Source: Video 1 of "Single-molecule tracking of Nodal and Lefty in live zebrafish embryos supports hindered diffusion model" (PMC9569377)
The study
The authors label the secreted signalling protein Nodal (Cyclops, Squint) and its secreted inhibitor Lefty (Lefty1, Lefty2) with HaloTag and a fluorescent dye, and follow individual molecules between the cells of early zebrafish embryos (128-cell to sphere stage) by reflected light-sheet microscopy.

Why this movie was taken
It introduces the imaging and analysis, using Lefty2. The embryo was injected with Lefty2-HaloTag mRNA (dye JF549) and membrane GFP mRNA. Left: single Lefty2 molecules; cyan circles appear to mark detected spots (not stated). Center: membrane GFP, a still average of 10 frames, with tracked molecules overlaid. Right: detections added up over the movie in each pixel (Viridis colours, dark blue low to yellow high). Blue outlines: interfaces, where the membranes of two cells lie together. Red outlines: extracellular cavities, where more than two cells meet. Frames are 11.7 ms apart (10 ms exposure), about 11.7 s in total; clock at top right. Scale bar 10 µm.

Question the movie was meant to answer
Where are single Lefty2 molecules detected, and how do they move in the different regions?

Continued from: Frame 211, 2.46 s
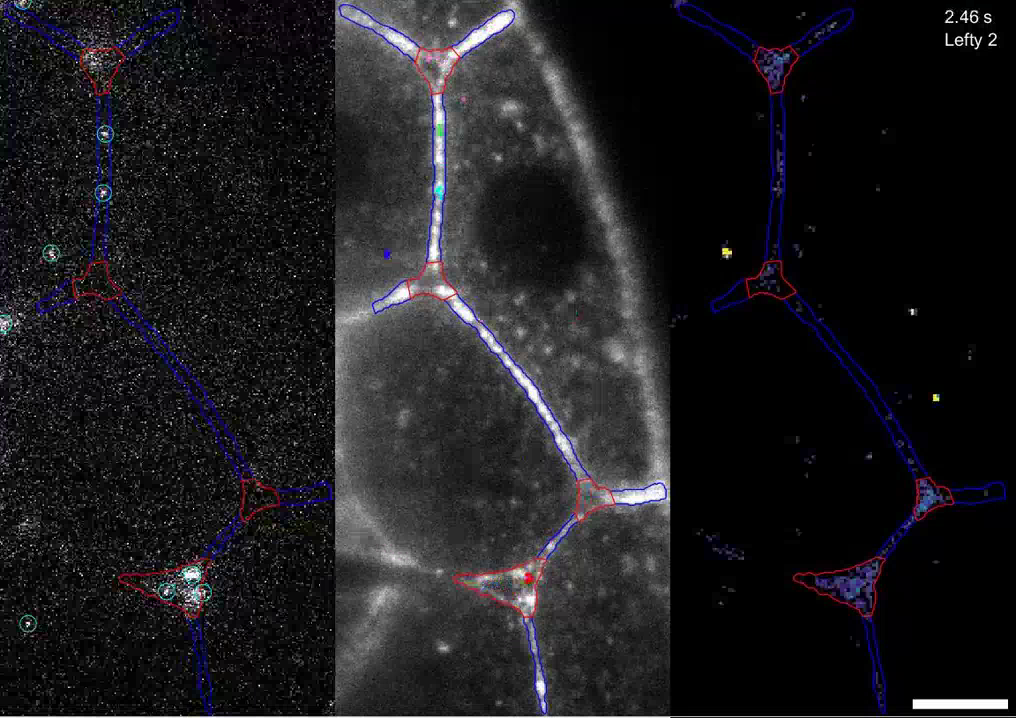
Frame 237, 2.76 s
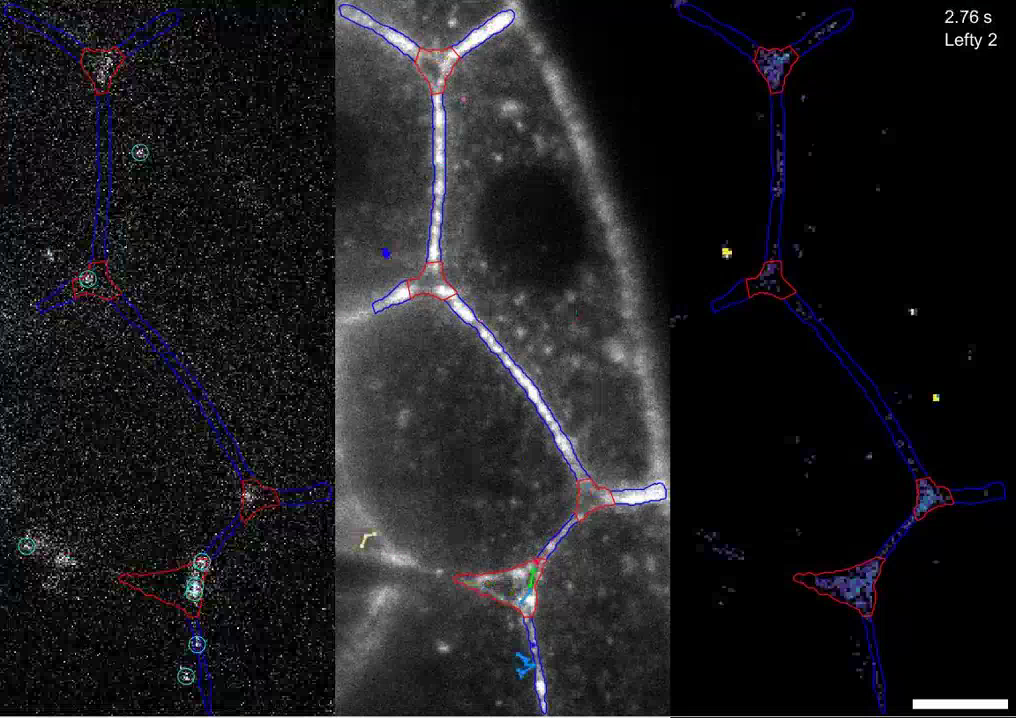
Lefty2 activity shifts into the clefts around the lowest cavity, where molecules are seen in transit more than held. In the lowest interface, spots return within about 0.5 µm of the mouth at 2.50, 2.57 and 2.62 s, with empty frames between them. Deeper in, a track builds from 2.67 to 2.78 s, moves toward one side and ends about 2 µm outside the outline, so this molecule may run along tilted membrane beside the cleft or lie over the neighbouring cell. Hindered diffusion would confine it as well as brief binding.

At the lower end of the short interface, spots lie slightly farther up the cleft at 2.50, 2.57 and 2.62 s, and one is about 1.4 µm further up at 2.71 s. The cleft is empty in several frames between, so successive visitors are likelier than one creeping molecule.

The lowest cavity dims, then refills along one side. The vertical interface yields no detections from 2.57 s, supporting short stays there. Lefty2 reappears as a cluster at the large lower cell's far border, with a short track, suggesting an unoutlined contact. The held molecule flickers but keeps its position.

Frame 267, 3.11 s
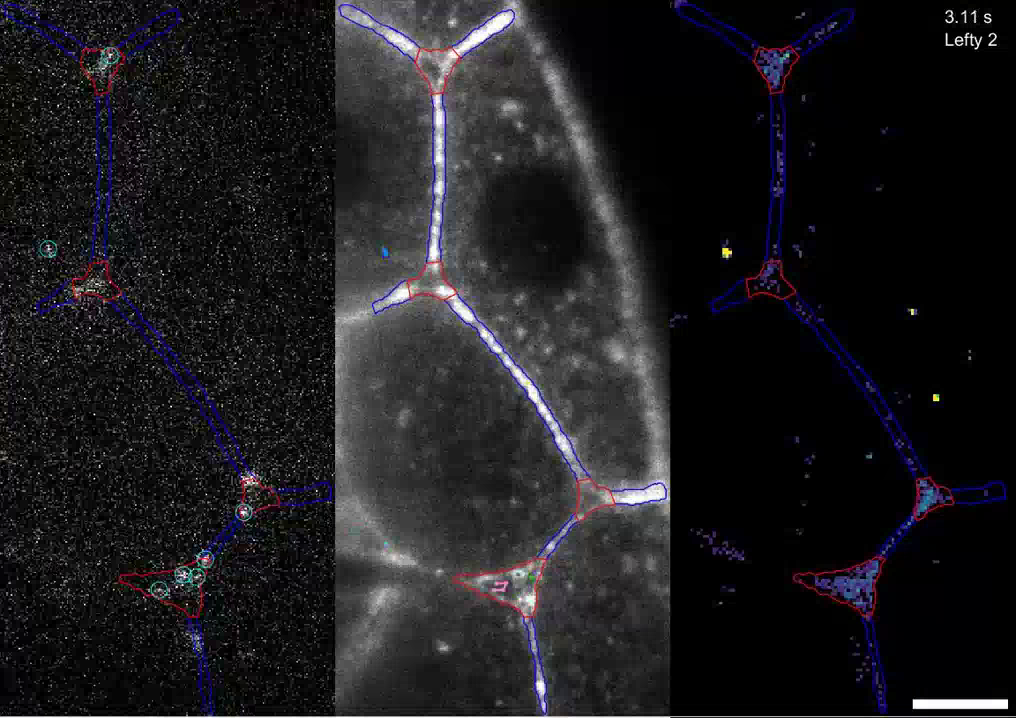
Lefty2 appears to pass along the short interface joining the two lower cavities. A burst fills the upper of the two at 2.81 s, a spot sits at its exit at 2.88 s, and from 2.90 to 2.95 s one lies about 2.7 µm down the cleft, shifting by under 1 µm. Detections near the lower mouth at 3.07 and 3.09 s are followed by one about 1.2 µm farther, at the cavity, by 3.11 s. No long stay is seen, and no track joins these sightings, so they may be successive molecules.

In the long diagonal interface, spots progress about 2.5 µm away from the upper cavity between 2.85 and 2.97 s, probably one molecule diffusing slowly along the cleft.

At the large lower cell's far border, a molecule's track runs nearly 4 µm beside a broad patch of membrane GFP toward the lowest cavity by 2.95 s, slowing over its last 70 ms. This strengthens the case for a tilted, unoutlined contact that guides Lefty2.

The lowest cavity empties by 2.88 s, then refills with scattered detections, as expected for rapid exchange. The held molecule remains near its old position although its track restarts, so a track's end need not mean departure.

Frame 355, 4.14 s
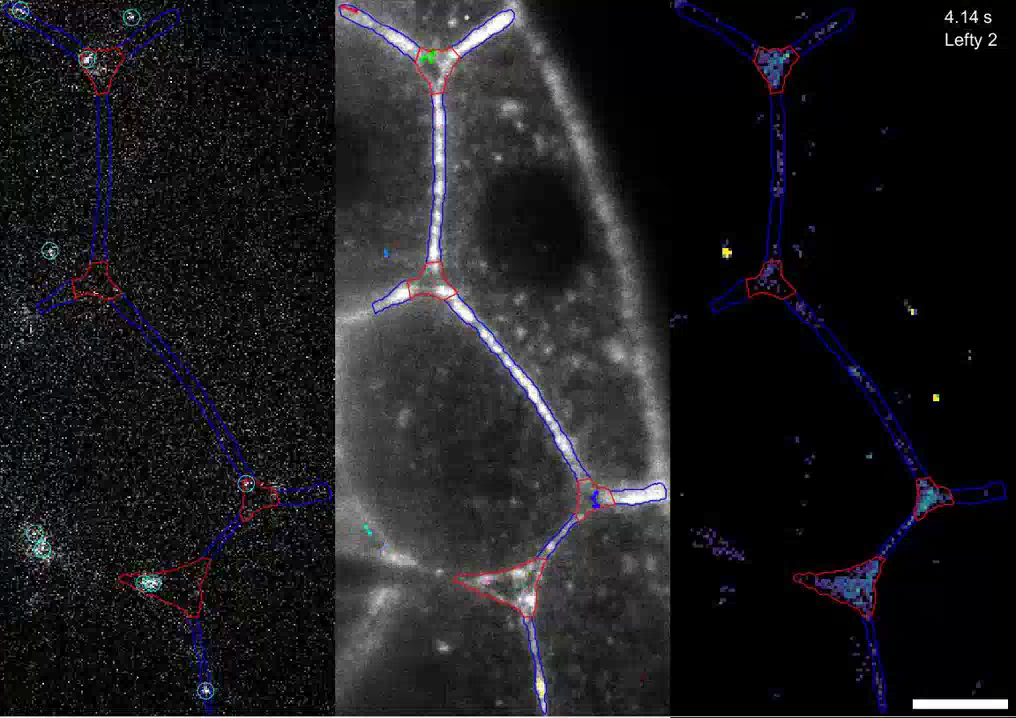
Lefty2 now makes its longest stop inside a cell contact so far. In the upper half of the long diagonal interface, a bright spot is detected in most frames from about 3.62 to 3.95 s, wandering by less than 2 µm, and the map gains a patch there. With published effective diffusion for Lefty2 (about 19 µm²/s, PMC4887204), more than 3 µm would be typical in a third of a second, so this favours transient binding to membrane or extracellular partners, though a tight spot in the cleft could also hold it. By 3.98 s it is gone; two spots then lie about 8 µm either side, too far for a likely diffusive step in 23 ms, so they are probably others.

Earlier, from 3.14 to 3.25 s, Lefty2 is seen near that contact's lower mouth and then about 1.5 µm farther in, where it slows.

At 4.14 s, compact tracks mark the deep lowest interface and an upper interface. By contrast, the lowest cavity fills at 3.63 s, empties by 3.98 s and refills, as expected for fluid exchange, while the uppermost holds signal from 3.46 s onward, probably repeated arrivals. Lefty2 brightens again at the large lower cell's far border. The held molecule persists despite missed detections.

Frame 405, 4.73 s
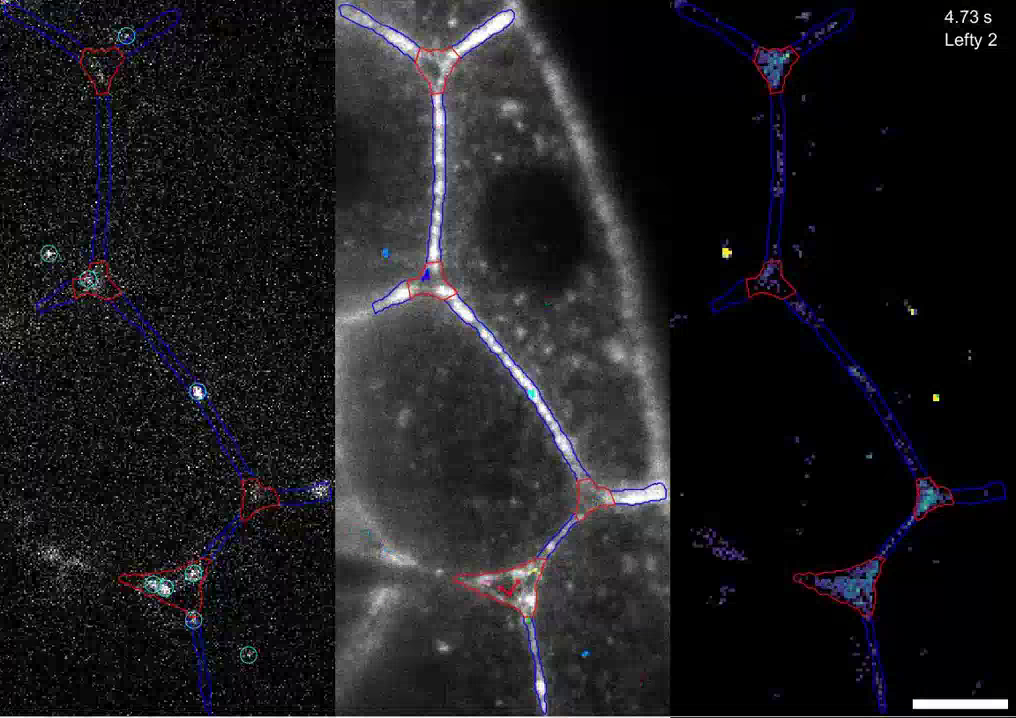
Lefty2 is again stopping inside the long diagonal contact. A very bright spot sits near its middle at 4.70 and 4.73 s with a compact track, about 2 µm from the map patch left by the earlier stay. Nothing was detected there at 4.63 s, so this stay is still under 100 ms. Briefer spots lay within about 2 µm of this point at 4.21, 4.33 to 4.38 and 4.49 s, so molecules visit the same stretch repeatedly. A slow molecule concentrates its light instead of smearing it, which fits transient binding, although several molecules together could look the same. Recurrence so close together may mean a sticky or narrow stretch of cleft.

At the contact's lower end, spots appear at the mouth at 4.14 s, in the adjoining cavity at 4.24 and 4.45 s, and at the mouth again at 4.54 s, suggesting exchange in both directions, though no track joins them. The lowest cavity dims at 4.45 s and then refills, as expected for fast diffusion in fluid.

At the large lower cell's far border, detections are sparse after 4.47 s, so Lefty2 there probably leaves focus or bleaches. The held molecule persists.

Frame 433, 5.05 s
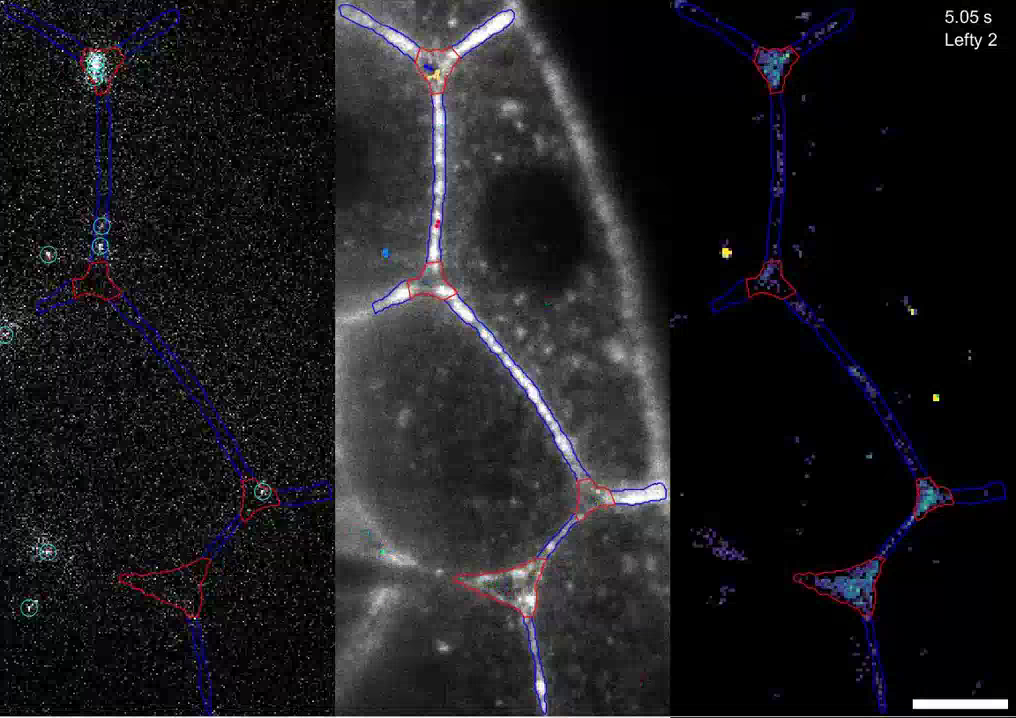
Lefty2's stay in the middle of the long diagonal contact ends by about 0.15 s. The bright spot is missed at 4.77 s, but one is detected within about 0.6 µm at 4.80 and 4.84 s, probably the same molecule after blinking, and nothing follows. The spot seen at 4.77 s at the contact's upper end lies some 10 µm away, too far for a plausible diffusive jump, so it is another molecule.

Lefty2 also recurs at the upper end of the short interface. Spots there from 4.80 to 4.82 s, at 4.89 s and from 4.98 to 5.03 s lie within about 0.6 µm, but the place is empty between them and again at 5.05 s. Because earlier sightings fell near this same mouth, the point is probably visited by successive molecules, perhaps funnelled by its shape, rather than being a long-lived trap.

The lowest cavity thins from several detections to none by 5.05 s, while the uppermost turns from haze to a dense burst within about 100 ms, consistent with independent fluid exchange. Two spots also appear low in the vertical interface, just above its lower cavity. Detections return at the large lower cell's far border, so the earlier fading was not a lasting loss. The held molecule persists.

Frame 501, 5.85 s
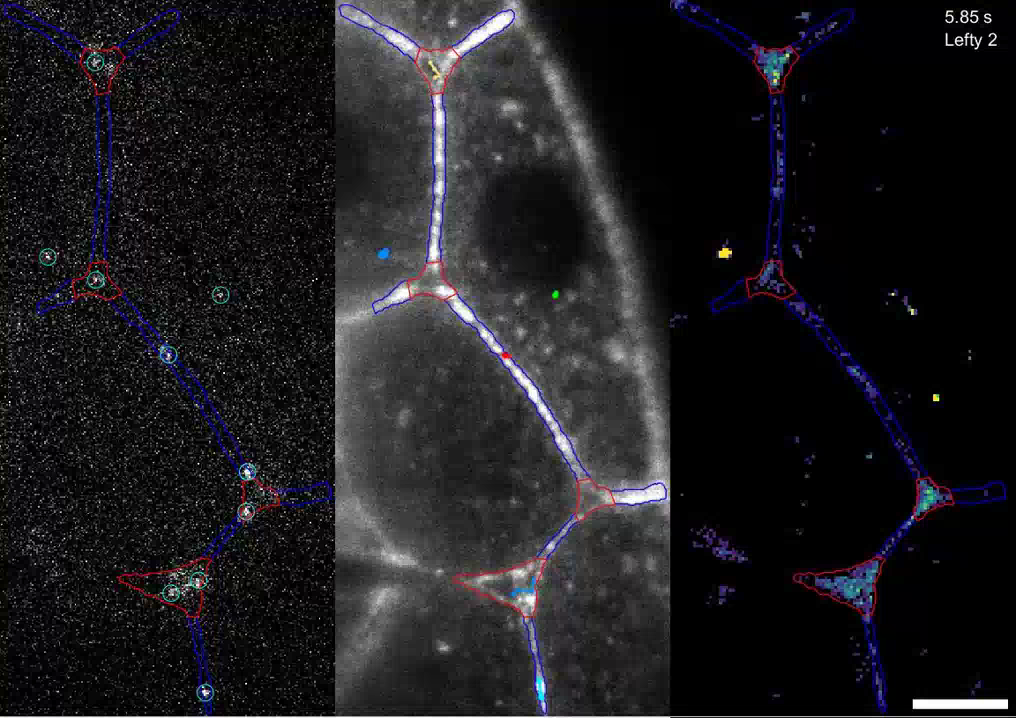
Lefty2 travels far into the vertical contact, stops, and turns back. Signal enters from the lower cavity at about 5.05 s and is about 5 µm up the cleft by 5.15 s. A spot stays within about 1 µm there until 5.22 s, one lies some 3 µm farther up at 5.31 to 5.36 s, and it returns almost the same distance by 5.41 s. Faint gaps prevent certain linking, but a path that reverses fits diffusion guided by apposed membranes with a brief stop, rather than directed flow toward either cavity.

In the lowest interface, spots at 5.71 and 5.85 s lie about 1.5 µm apart, and the track spans less than about 3 µm along the cleft, though others are present at 5.80 to 5.83 s. Several spots also appear in the upper half of the diagonal interface from 5.76 s, near earlier stays.

The uppermost cavity empties, then fills with bursts from 5.45 to 5.71 s. The usually quiet cavity at the vertical interface's other end holds haze or detections at intervals from 5.19 s onward, probably successive arrivals.

In the edge cell, a molecule near GFP-marked puncta moves only about 0.3 µm from 5.62 to 5.85 s, probably on a vesicle. The older held molecule persists.

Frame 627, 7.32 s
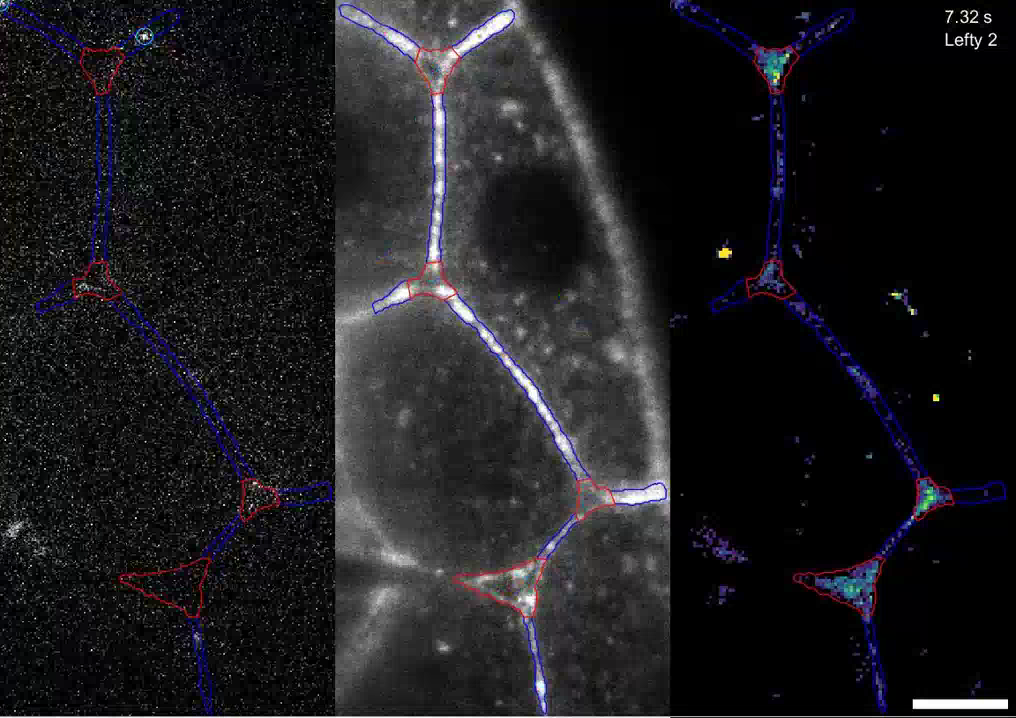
Lefty2 inside the edge cell moves like vesicle cargo. The molecule near GFP-marked puncta is followed intermittently from 5.85 to 7.11 s and shifts steadily by about 1.6 µm toward the embryo's outer edge, at about 1.3 µm/s. A persistent direction at this speed fits motor-driven transport better than diffusion or fixed binding, although no cytoskeleton is labelled. The long-held molecule over another cell is last detected at 7.09 s, after creeping about 0.9 µm over the movie. Earlier gaps ended in redetection, so it may be blinking, but bleaching is plausible after seven seconds.

In the middle of the long diagonal contact, a spot stays within about 1 µm from 7.14 to 7.30 s, in the stretch where earlier stays fell. This supports a sticky or narrow place with stops of 0.1 to 0.2 s, after about a second with almost no detections there.

In the lowest cavity, spots recur between 6.60 and 7.07 s with empty frames between them, probably successive arrivals. Lefty2 brightens the uppermost cavity's mouth at 6.08 s and its lumen at 6.34 s; by 7.07 s it occupies both contacts above, consistent with cavity–cleft exchange.

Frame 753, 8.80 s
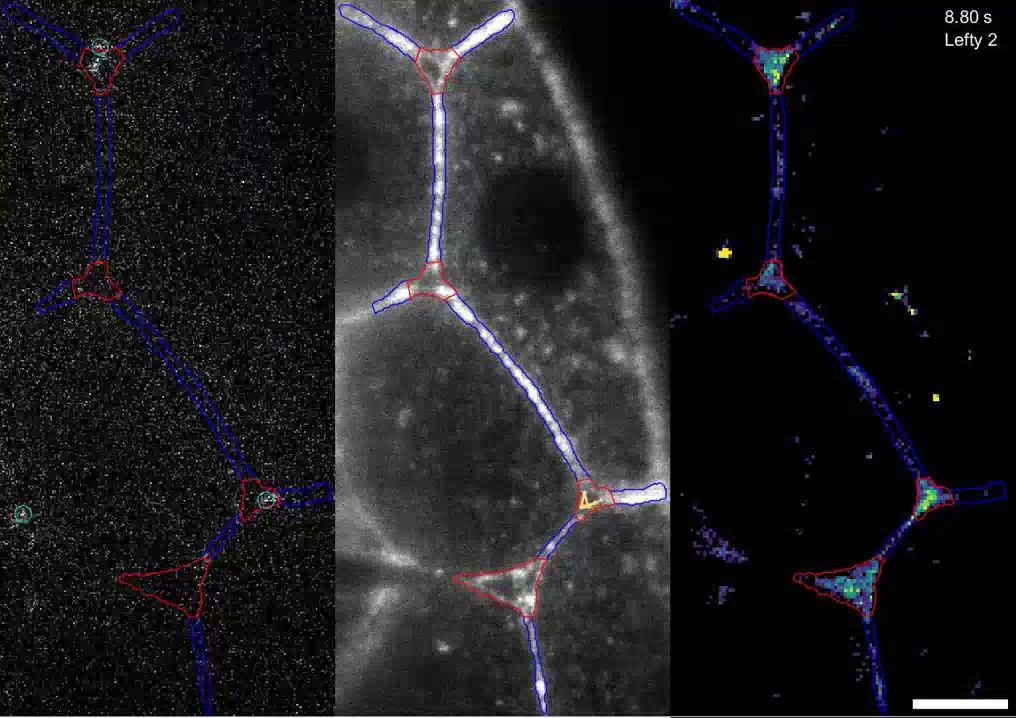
Lefty2 visits the middle of the long diagonal contact several times without a long stay. Two spots lie about 1 µm apart there at 8.31 s, and one is detected at 8.42 s. Two more at 8.52 s then separate: one moves about 2.5 µm up the cleft, while the lower sightings step downward, by about 4 µm in the last 23 ms, by 8.59 s. So molecules meet at this stretch and leave quickly in opposite directions. Recurrence on the existing map patch still fits a sticky or narrow place, but the gaps between detections favour separate short visits over one molecule held for a quarter of a second.

At the upper end of the short interface, spots at 7.82 and 8.03 s nearly coincide after a gap, and the second moves about 1 µm up into the cavity by 8.10 s, which shows release rather than capture.

The cavities turn over faster: the one between these contacts is empty at 7.58 s, holds detections at 8.05 s and is empty at 8.31 s, and at 8.80 s a zigzag track spans about 2 µm of its lumen, as expected for fluid diffusion bounded by membranes.

The long-held molecule is not redetected, so bleaching or departure now looks likelier than blinking, and fewer molecules light up altogether than earlier.

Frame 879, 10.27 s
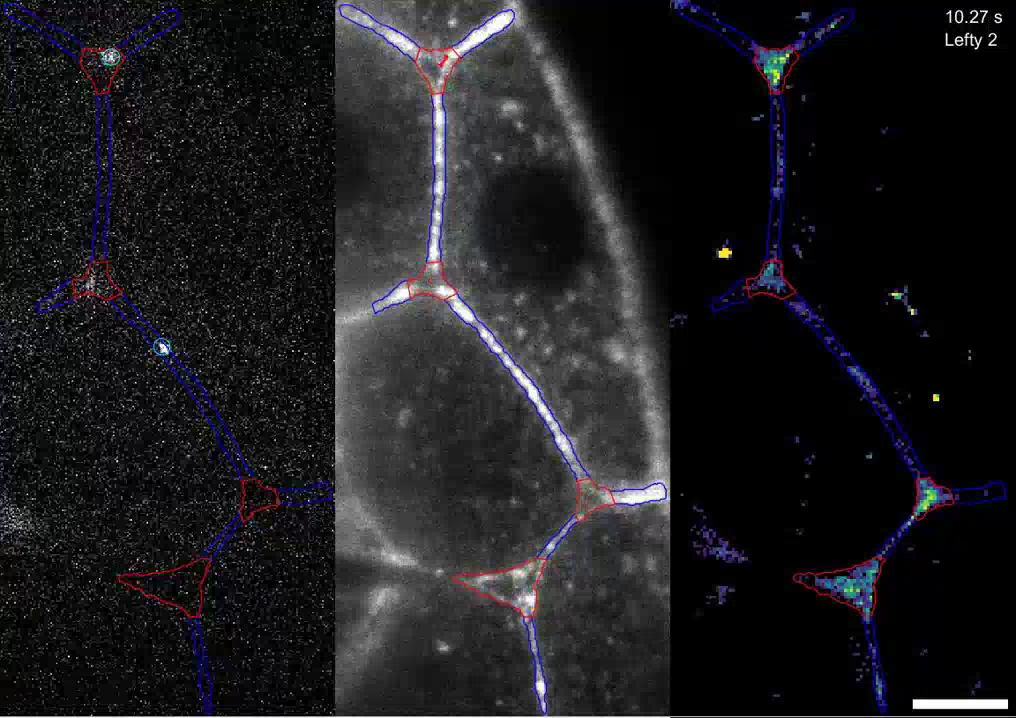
Lefty2 enters the long diagonal contact from its upper cavity and slows inside. At 10.04 s spots lie in the cleft just beyond the cavity, by 10.13 s one is about 4 to 5 µm in, and at 10.20 s one is 2 µm deeper. From there a bright spot moves back by about 1.7 µm by 10.27 s. The jumps and missed frames leave room for more than one molecule, but the sequence fits diffusion along the cleft followed by hindrance. It slows above the stretch where earlier stays clustered, so retention is not limited to that place.

In one of the two contacts above the uppermost cavity, a spot is held to within about 0.5 µm at 9.29 to 9.36 s, then one lies about 1.5 µm nearer the cavity at 9.38 s. The spot back at the first place at 9.57 s follows a gap, so it is probably a second visitor.

The cavities still exchange independently: the uppermost stays active from 9.55 s, while the lowest crowds at 9.29 s, thins and is empty by 10.27 s.

At the large lower cell's far border, Lefty2 alternates between detections and haze. The map changes slowly, with cavities still ahead of interfaces, and the long-held molecule remains undetected, further favouring bleaching or departure.

